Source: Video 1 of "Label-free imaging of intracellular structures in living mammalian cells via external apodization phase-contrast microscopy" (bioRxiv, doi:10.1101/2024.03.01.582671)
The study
The authors use external apodization phase-contrast (ExAPC) microscopy, in which an apodized phase plate sits outside the objective lens, to film the inside of living mammalian cells without stains, and compare it with other kinds of microscopy.

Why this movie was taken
It is a test of fast time-lapse imaging. It shows living U-2 OS cells (human osteosarcoma line), with no drug treatment or fluorescent marker mentioned. There is one greyscale panel. Grey level reports the phase shift of light passing through the cell, which depends on refractive index, so every structure that shifts phase appears at once; none is labelled or identified in this movie. The methods give a 100x, 1.49 NA oil objective and 37°C, 5% CO2. Frames are 50 ms apart, 60 frames, with the printed clock (h:mm:ss.ms) running from 0 to 2.950 s. Playback at 20 frames per second is real time. Scale bar 2.5 µm.

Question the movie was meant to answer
What can be followed inside a living, unlabelled cell at sub-second intervals, and what, if anything, moves or changes shape over about 3 s?

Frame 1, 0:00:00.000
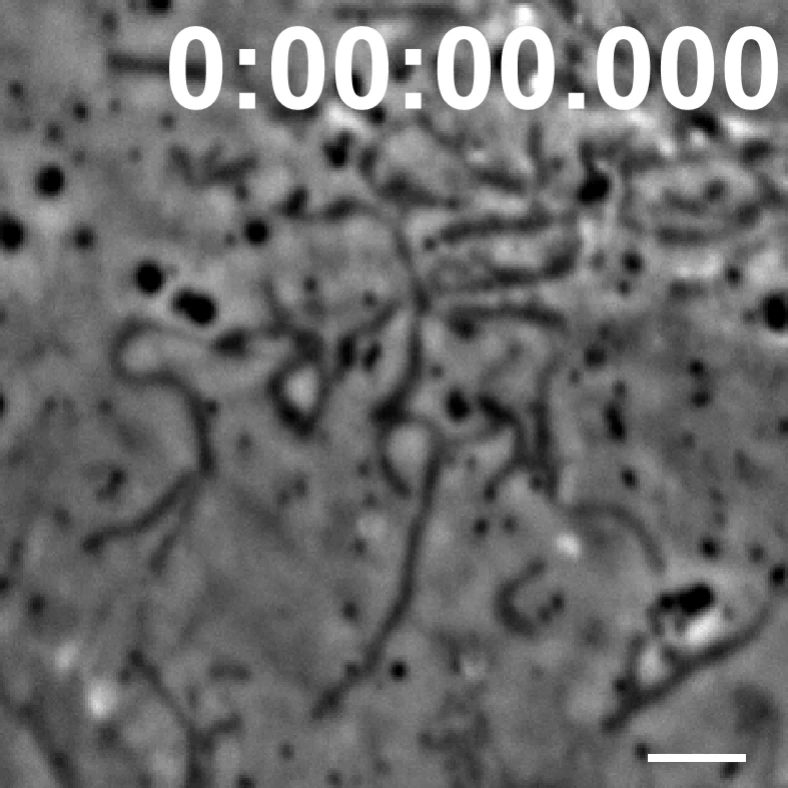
This is a thin part of a living U-2 OS cell, about 20 µm across, where organelles denser than the cytosol appear dark because they delay light more. The threads, roughly 0.3-0.5 µm wide and many microns long, are most likely mitochondria; in the authors' FCCP movie of the same cell line, such threads give way to rounded bodies after the uncoupler is added. The compact, very dark spheres are probably lipid droplets or dense lysosomes. Many smaller dots are probably lysosomes or other dense vesicles, and the few pale spots may be fluid-filled endosomes or vacuoles: a related phase-contrast study matched dark vesicles to lysosomes and brighter ones to endocytic vesicles, though appearance changed with the objective [PMC11496782]. Shape and density alone cannot settle these identities.

In other mammalian cells, kinesin and dynein haul such organelles along microtubules at roughly one to a few microns per second, between pauses and thermal jiggling. Mitochondria also bend, slide, divide by Drp1 constriction and fuse through mitofusins and OPA1. Sampling every 50 ms for 3 s should separate jitter from directed runs, but will catch fission or fusion only by luck.

The mitochondria look elongated rather than fragmented, which argues against severe stress. One long thread reaches into the sparse cytoplasm, others branch or curl into loops, and short pieces lie among them; some apparent junctions may simply be crossings. Organelles crowd together at one side, probably the thicker region nearer the nucleus. A single frame cannot yet show which of them are moving.

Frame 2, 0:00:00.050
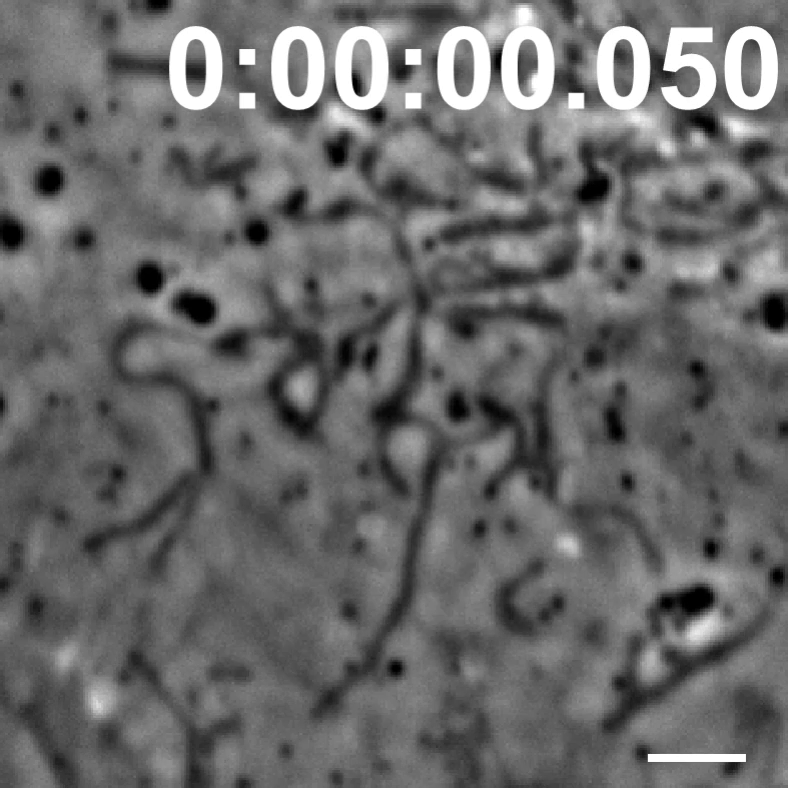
Over 50 ms a few small vesicles shift while the larger organelles essentially hold still. A dense dot beside the far end of the long mitochondrion moves about 0.1 µm, and another near the crowded region moves a similar distance, but in no shared direction with the other small dots. The mitochondrial threads, their loops and the large dark spheres keep their positions, so this is neither stage drift nor flow of the whole cytoplasm.

A 0.1 µm step in 50 ms would equal about 2 µm/s. Motors can reach that, since Rab6 vesicles in HeLa cells run at about 1.2 or 1.7 µm/s and dynein-driven ones at 2-4 µm/s [PMC7710357], but it is also ordinary for a small particle jostled by thermal motion and by motor-driven stirring of the cytoplasm. Jitter in mixed directions is therefore the likelier reading, though a single step cannot exclude the start of a directed run. Larger organelles meet more drag, and mitochondria are probably also held by the cytoskeleton and ER contacts. No fission or fusion is visible.

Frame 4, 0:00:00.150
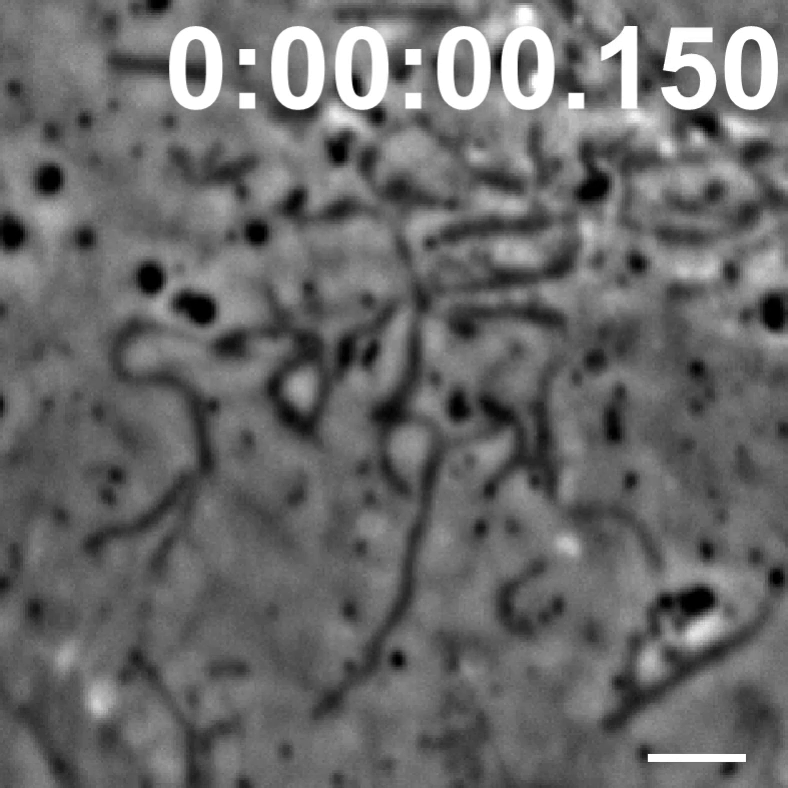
Small vesicles keep wandering while the mitochondrial network holds still, and one vesicle now moves persistently enough to make a directed run plausible. The dense dot beside the far end of the long mitochondrion takes two successive steps the same way, toward the crowded region, covering about 0.2 µm in 100 ms. If a motor is pulling it, dynein would be a reasonable guess, provided that region is nearer the nucleus and its microtubules point outward; about 2 µm/s lies within the range reported for dynein-driven vesicles in HeLa cells [PMC7710357]. Yet two aligned thermal steps are not rare, so jitter remains possible.

Other vesicles move 0.1-0.2 µm in differing directions, including the one near the crowded region, which argues against a shared cytoplasmic current. A small companion beside that vesicle fades, probably by moving out of the focal plane, so its fading is not evidence of fusion. The mitochondrial threads, loops and large dark spheres show no clear displacement, remodelling or division, consistent with greater drag or tethering.

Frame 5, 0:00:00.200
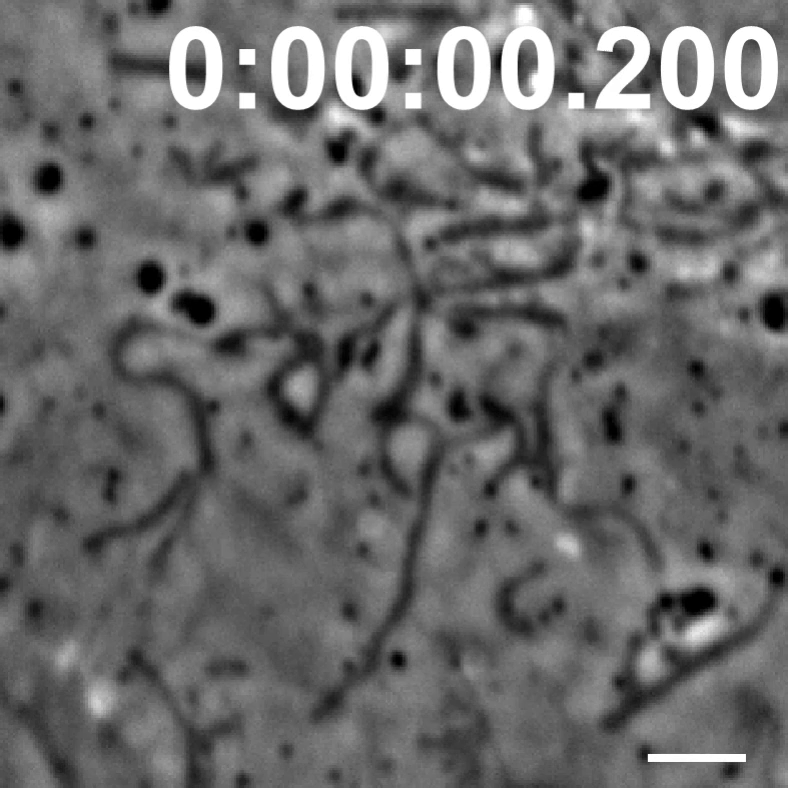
The small vesicles keep jostling without any visible net transport, and the candidate directed run does not continue. The dense dot beside the far end of the long mitochondrion holds its position over this 50 ms, so its two earlier aligned steps now look more like jitter, although a motor-driven cargo could also have paused.

Elsewhere, a vesicle between the curled mitochondrion and the crowded region shifts by about 0.1 µm, and two neighbouring vesicles near the branched thread on the opposite side change their alignment slightly. Many other dots barely move. This unevenness suggests that vesicles differ in local confinement or attachment, for example to the cytoskeleton or ER, though one interval cannot separate that from chance. Some faint dots gain or lose contrast, probably by small movements in depth.

The mitochondria and large dark spheres keep their shape and place, with no fission or fusion.

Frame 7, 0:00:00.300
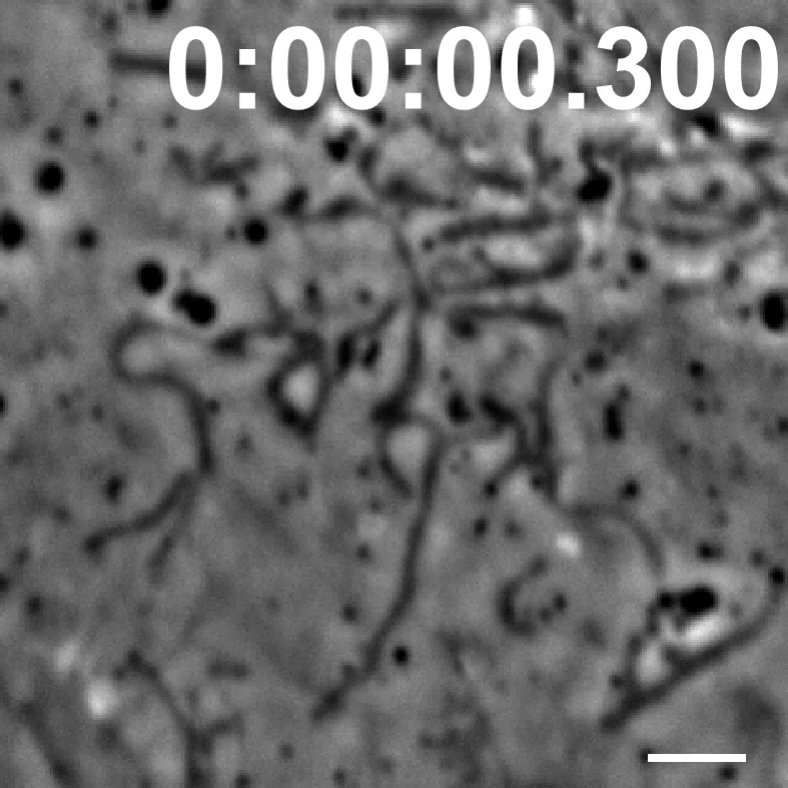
The small vesicles are still being stirred, and the dense dot beside the far end of the long mitochondrion moves again, by about 0.07 µm in each 50 ms. It covers about 0.15 µm, again roughly toward the crowded region. That revives the idea of a motor-driven cargo that paused and resumed, although confined jitter could still produce these steps.

Near the branched mitochondrion, the two neighbouring vesicles come together and now appear as one compact body. Overlap along the light path is the simplest explanation; membrane docking or fusion would need the pair to stay single.

On the same side of the cell but closer to the crowded region, small vesicles shift 0.1-0.2 µm while the large dark spheres there barely move, one of them by about 0.04 µm. This fits local jostling of small bodies against the greater drag on large ones. The mitochondria, probably held by drag and tethers, show no clear remodelling.

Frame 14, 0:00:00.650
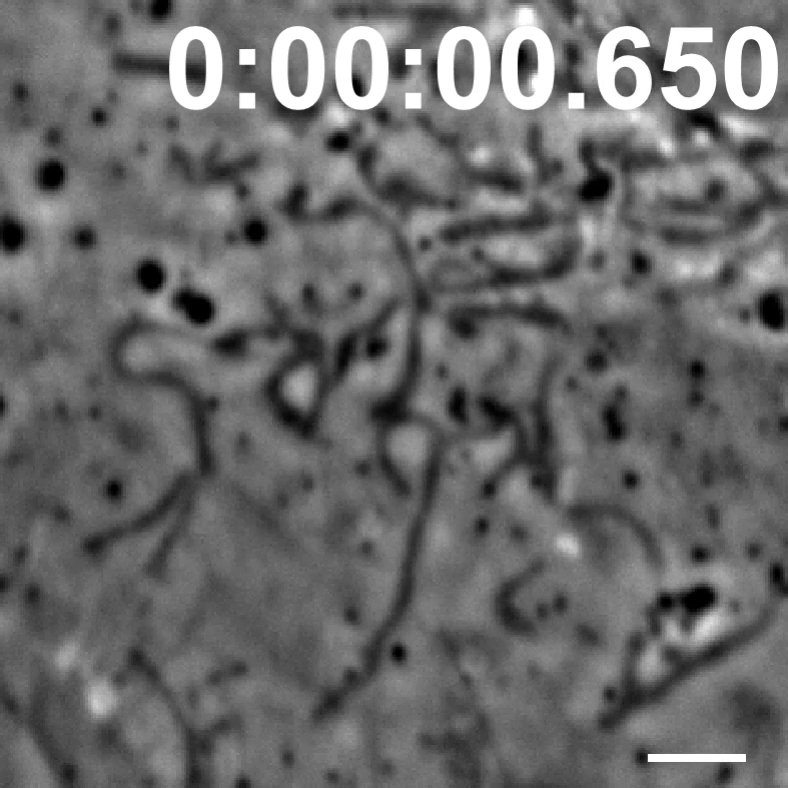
Most vesicles are stirred within small neighbourhoods, but two have advanced steadily since the start. The dense dot beside the far end of the long mitochondrion ends only about 0.1 µm from its position 350 ms earlier, far short of the 0.7 µm expected at its earlier apparent speed, so confined jitter, perhaps with brief motor pulls, fits it best. By contrast, a dense body beside the crowded region has moved about 0.3 µm in 0.65 s, becoming rounder as a smaller lobe or neighbour falls behind, and a vesicle in the clear cytoplasm beside the thin connecting thread has moved nearly 0.4 µm away from that thread. At roughly 0.5 µm/s in small, consistent steps, both suit slow transport better than jitter, though local flow is possible.

The pair near the branched mitochondrion separates into two lobes again at 0.450 s and then overlaps once more, so the earlier merged look was not completed fusion.

The thin, probably mitochondrial thread linking the crowded region to the long mitochondrion becomes a more continuous arc. A slight flex or shift in depth would explain this without growth or fusion. The rest of the network keeps its layout, with no division.

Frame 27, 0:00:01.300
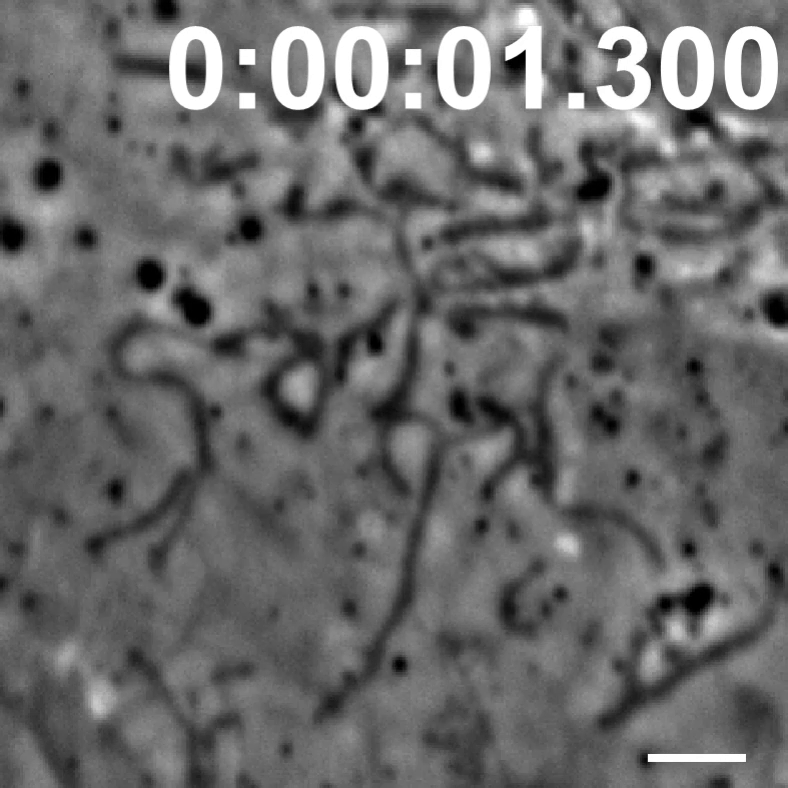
Directed movement of single vesicles is now clear against the jitter. The dense body beside the crowded region travels a further 0.6 µm, passing the upper end of the thin connecting thread, for nearly 0.9 µm in all. The vesicle beside that thread moves about 0.3 µm more in the same direction as before, reaching nearly 0.7 µm in 1.3 s. Motor transport is plausible for both. Speed alone cannot prove it, because brief directed vesicle motions of about 0.55 µm/s in fibroblasts were little affected by depolymerizing actin or microtubules [PMC6125338], though these runs last longer than those bursts.

The thread's upper end looks steeper and kinked from about 1.000 s, but its course shifts by no more than about 0.1 µm. Several strands cross there, and their relative contrast changes, so a small tilt or change of depth is likelier than a large bend; contact, overlap and fusion with the neighbouring mitochondrion look alike.

The dot beside the long mitochondrion drifts about 0.3 µm away from the crowded region, further weakening the dynein idea. Elsewhere, an elongated body resolves into several small dots, probably clustered vesicles separating rather than an organelle dividing.

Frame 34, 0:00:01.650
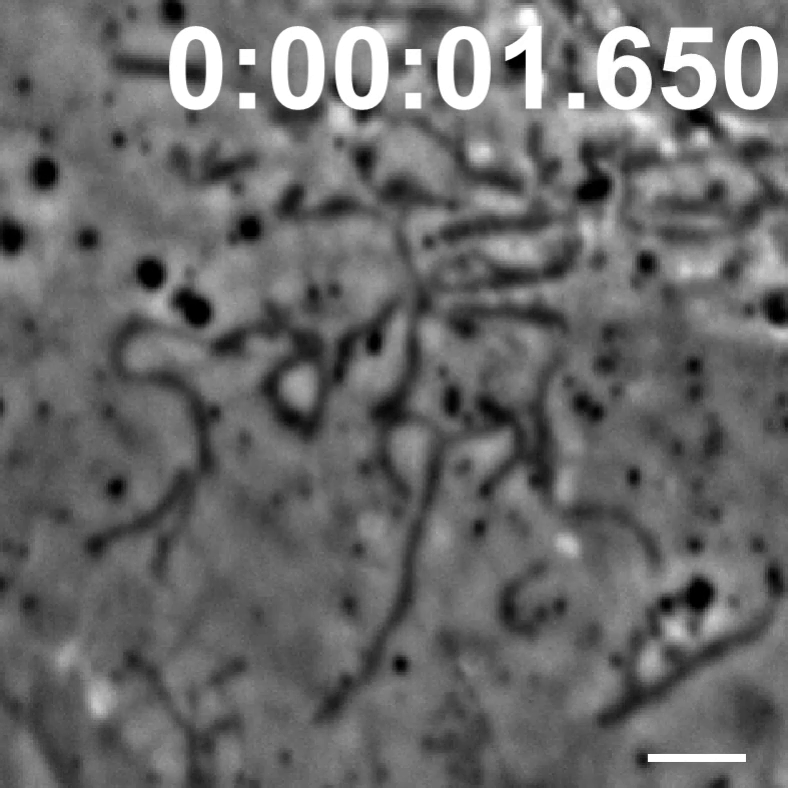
Vesicles carry nearly all the movement over these 350 ms, while the mitochondrial network holds its layout. The thread between the crowded region and the long mitochondrion keeps the same course and the same kinked appearance, so nothing is pulling it far. The adjacent mitochondrion still meets it, but lasting contact does not demonstrate fusion.

Beyond the mitochondria nearest the thread, a small vesicle cluster shifts about 0.5 µm toward them, its two main members staying together. That average, about 1.4 µm/s, is compatible with motor transport, perhaps of linked vesicles, but local stirring could also carry them. The vesicle beside the thread continues its earlier course for another 0.23 µm, and a small vesicle in the sparse cytoplasm beyond the large spheres moves about 0.4 µm in a more jittery way. A dense body near the cluster turns more upright and moves about 0.2 µm, whereas the dot beside the long mitochondrion barely changes, so there is no cell-wide flow.

One short mitochondrial branch has a less bulbous tip, probably from flexing or tilting in depth. No division is visible.

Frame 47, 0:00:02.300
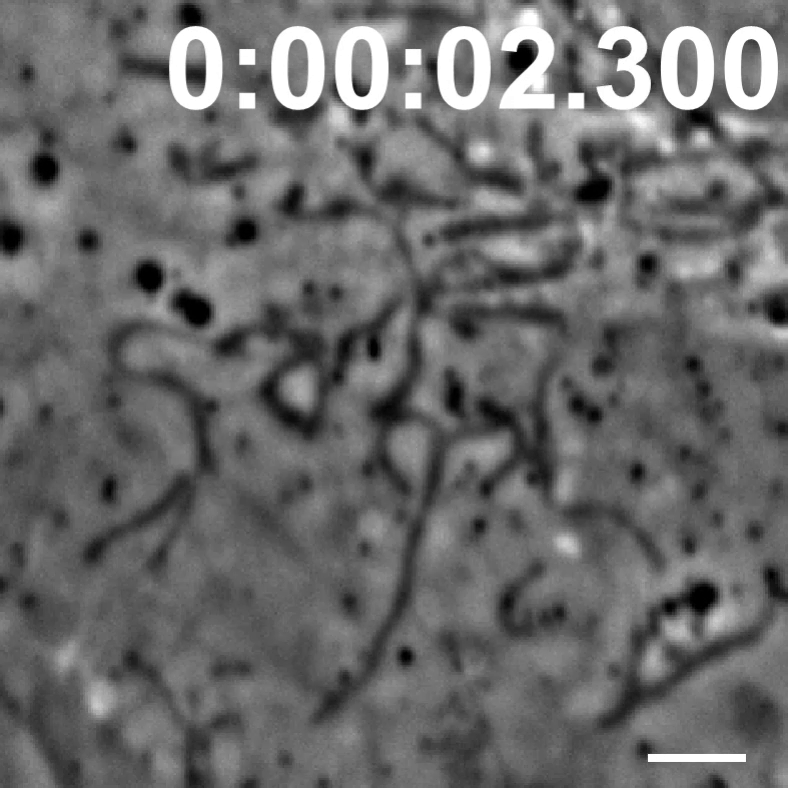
One vesicle ends a persistent run and turns back, while thin mitochondrial branches flex slightly. The vesicle beside the connecting thread continues until about 1.850 s, having covered 1.0 µm at a little over 0.5 µm/s, stops roughly half a micron from a neighbouring vesicle and moves back about 0.14 µm. Run, pause and reversal would suit cargo carrying opposing motors, as seen with purified dynein and kinesin on vesicles [PMC10662051], but no motor is visible here.

The short arm of the branched mitochondrion straightens and its longer arm's tip shifts nearly 0.2 µm. In frog melanocytes, microtubules pass their jitter to mitochondria and actin restrains them [PMC10008531]; the same may hold here. The connecting thread looks like a smoother arc again while its course barely moves, which suits a change in depth among overlapping strands.

The dot beside the long mitochondrion moves back about 0.25 µm toward the crowded region, favouring confined wandering. The body near the branched mitochondrion briefly shows two lobes near 2.100 s and then looks elongated, which argues against complete fusion. Elsewhere, two vesicles become a row of three by about 2.2 s, probably because another entered focus. No mitochondrial division is visible.

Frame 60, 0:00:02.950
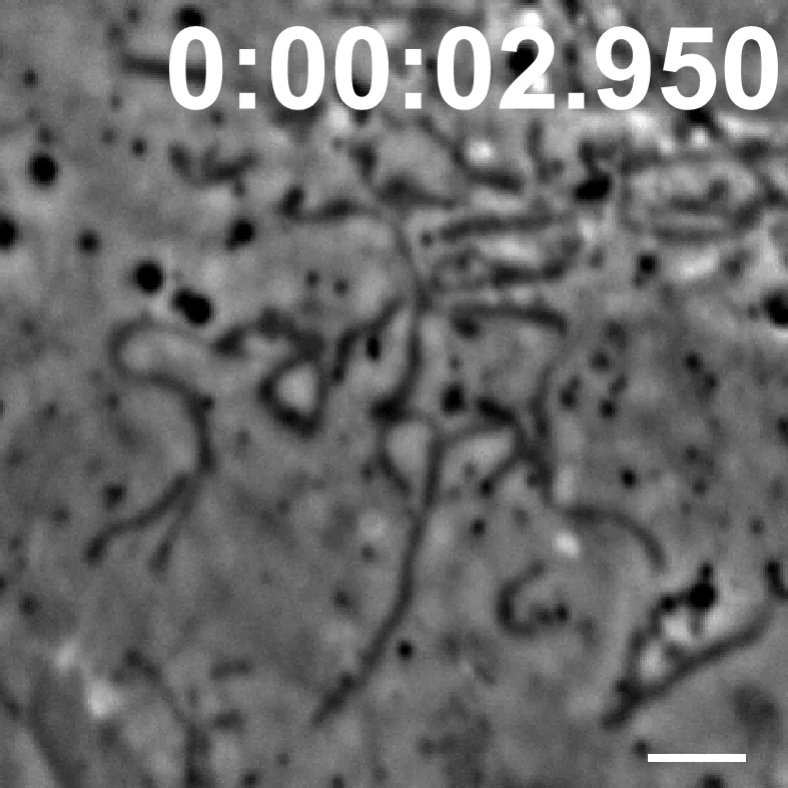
Vesicles continue to rearrange locally while the mitochondrial network only flexes. Beside the mitochondria nearest the bent thread, the vesicle cluster loosens: its close pair separates as the two members move about 0.25 and 0.35 µm in roughly opposite directions, roughly doubling the gap between their centres to just over 1 µm. Most of this is complete by 2.650 s, and the new spacing then largely holds. Separation argues against a firmly linked cargo; separate motors or local stirring could explain it.

The dot beside the long mitochondrion moves only about 0.15 µm, fitting confined wandering. The row of three vesicles looks like two again, probably through a change of depth or overlap. A branched mitochondrion's longer arm curves slightly more, but the connecting thread remains a similar arc.

Over these 3 s, most vesicles wander locally, while a few travel about a micron, one of them in a smooth run followed by reversal. Mitochondrial shafts move least, mostly within about 0.1 µm, and two large dense spheres drift nearly 0.4 µm while others hardly move. No division is visible, fusion is neither demonstrated nor excluded, and whether motors drive the persistent runs is not shown.

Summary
In this thin region of a U-2 OS cell, dense vesicles move through cytoplasm while long, probably mitochondrial threads keep their overall layout and flex by about 0.1-0.2 µm at most. Small vesicles mostly jitter by 0.1-0.2 µm in differing directions, and most remain in their neighbourhood for the whole 3 s. A few do not. The kymograph shows a dense body beside the crowded region advancing about 0.45 µm, fairly steadily, until about 0.9 s; it then leaves the sampled line and has gone nearly 0.9 µm by 1.300 s. A vesicle beside the thin connecting thread travels 1.0 µm in 1.85 s, then stops and turns back. The mitochondrion crossing the kymograph line hardly shifts in 3 s.

By 1.650 s a vesicle cluster near the mitochondria has shifted about 0.5 µm, and by 2.950 s its close pair has separated to about 1 µm. The thread joining the crowded region to the long mitochondrion looks steep and kinked at some times and arced at others, but its course moves no more than about 0.1 µm, so a small tilt or change of depth among crossing strands fits better than bending or rearrangement. Two large dark spheres drift nearly 0.4 µm. Motors, cytoskeletal stirring and thermal motion probably all contribute. No division is visible.

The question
Partly answered. Without labels, 50 ms sampling follows single vesicles, large dense spheres and thin mitochondria-like threads. Vesicles move most: jitter dominates from the first steps, with steady advances by two bodies over 1.3 s or more and a cluster that shifts and then separates. The threads change shape modestly, with the branched mitochondrion's longer arm tip shifting nearly 0.2 µm by 2.300 s, while the long mitochondrion stays nearly still. Organelle identities, motor use and fusion remain unresolved, because overlap, contact and movement in depth look alike. Three seconds is also too short to expect division, so its absence says little about how often it happens.

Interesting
1. The vesicle beside the connecting thread makes the clearest directed run: 1.0 µm in 1.85 s in small aligned steps, then a reversal. Confidence in the directed motion is high and in a motor cause moderate, since short directed motions of similar speed in fibroblasts were little affected by depolymerizing microtubules or actin [PMC6125338]. Another small vesicle, in the sparse cytoplasm beyond the large spheres, ends about 1.7 µm away, but its steps are jittery and it passes close to a fainter vesicle, so chance, local flow or a swapped identity are harder to exclude. Label microtubules and compare nocodazole or dynein inhibition.

2. The faint strand between the long mitochondrion and its hooked neighbour gains contrast after about 1.6 s and is a distinct arch at 2.950 s. It could be a thin mitochondrial bridge, a fusion intermediate, or a strand entering focus. Confidence is low. Matrix photoactivatable GFP would show whether contents are shared; z-stacks would test depth.

3. Two vesicles near the branched mitochondrion, separate at 0.150 s, overlap by 0.300 s, show two lobes again at 0.450 s, look single through 1.650 s, and briefly show two lobes near 2.100 s. This favours docking or overlap over complete fusion, with moderate confidence. Two-colour endosome and lysosome markers with content mixing would distinguish them.

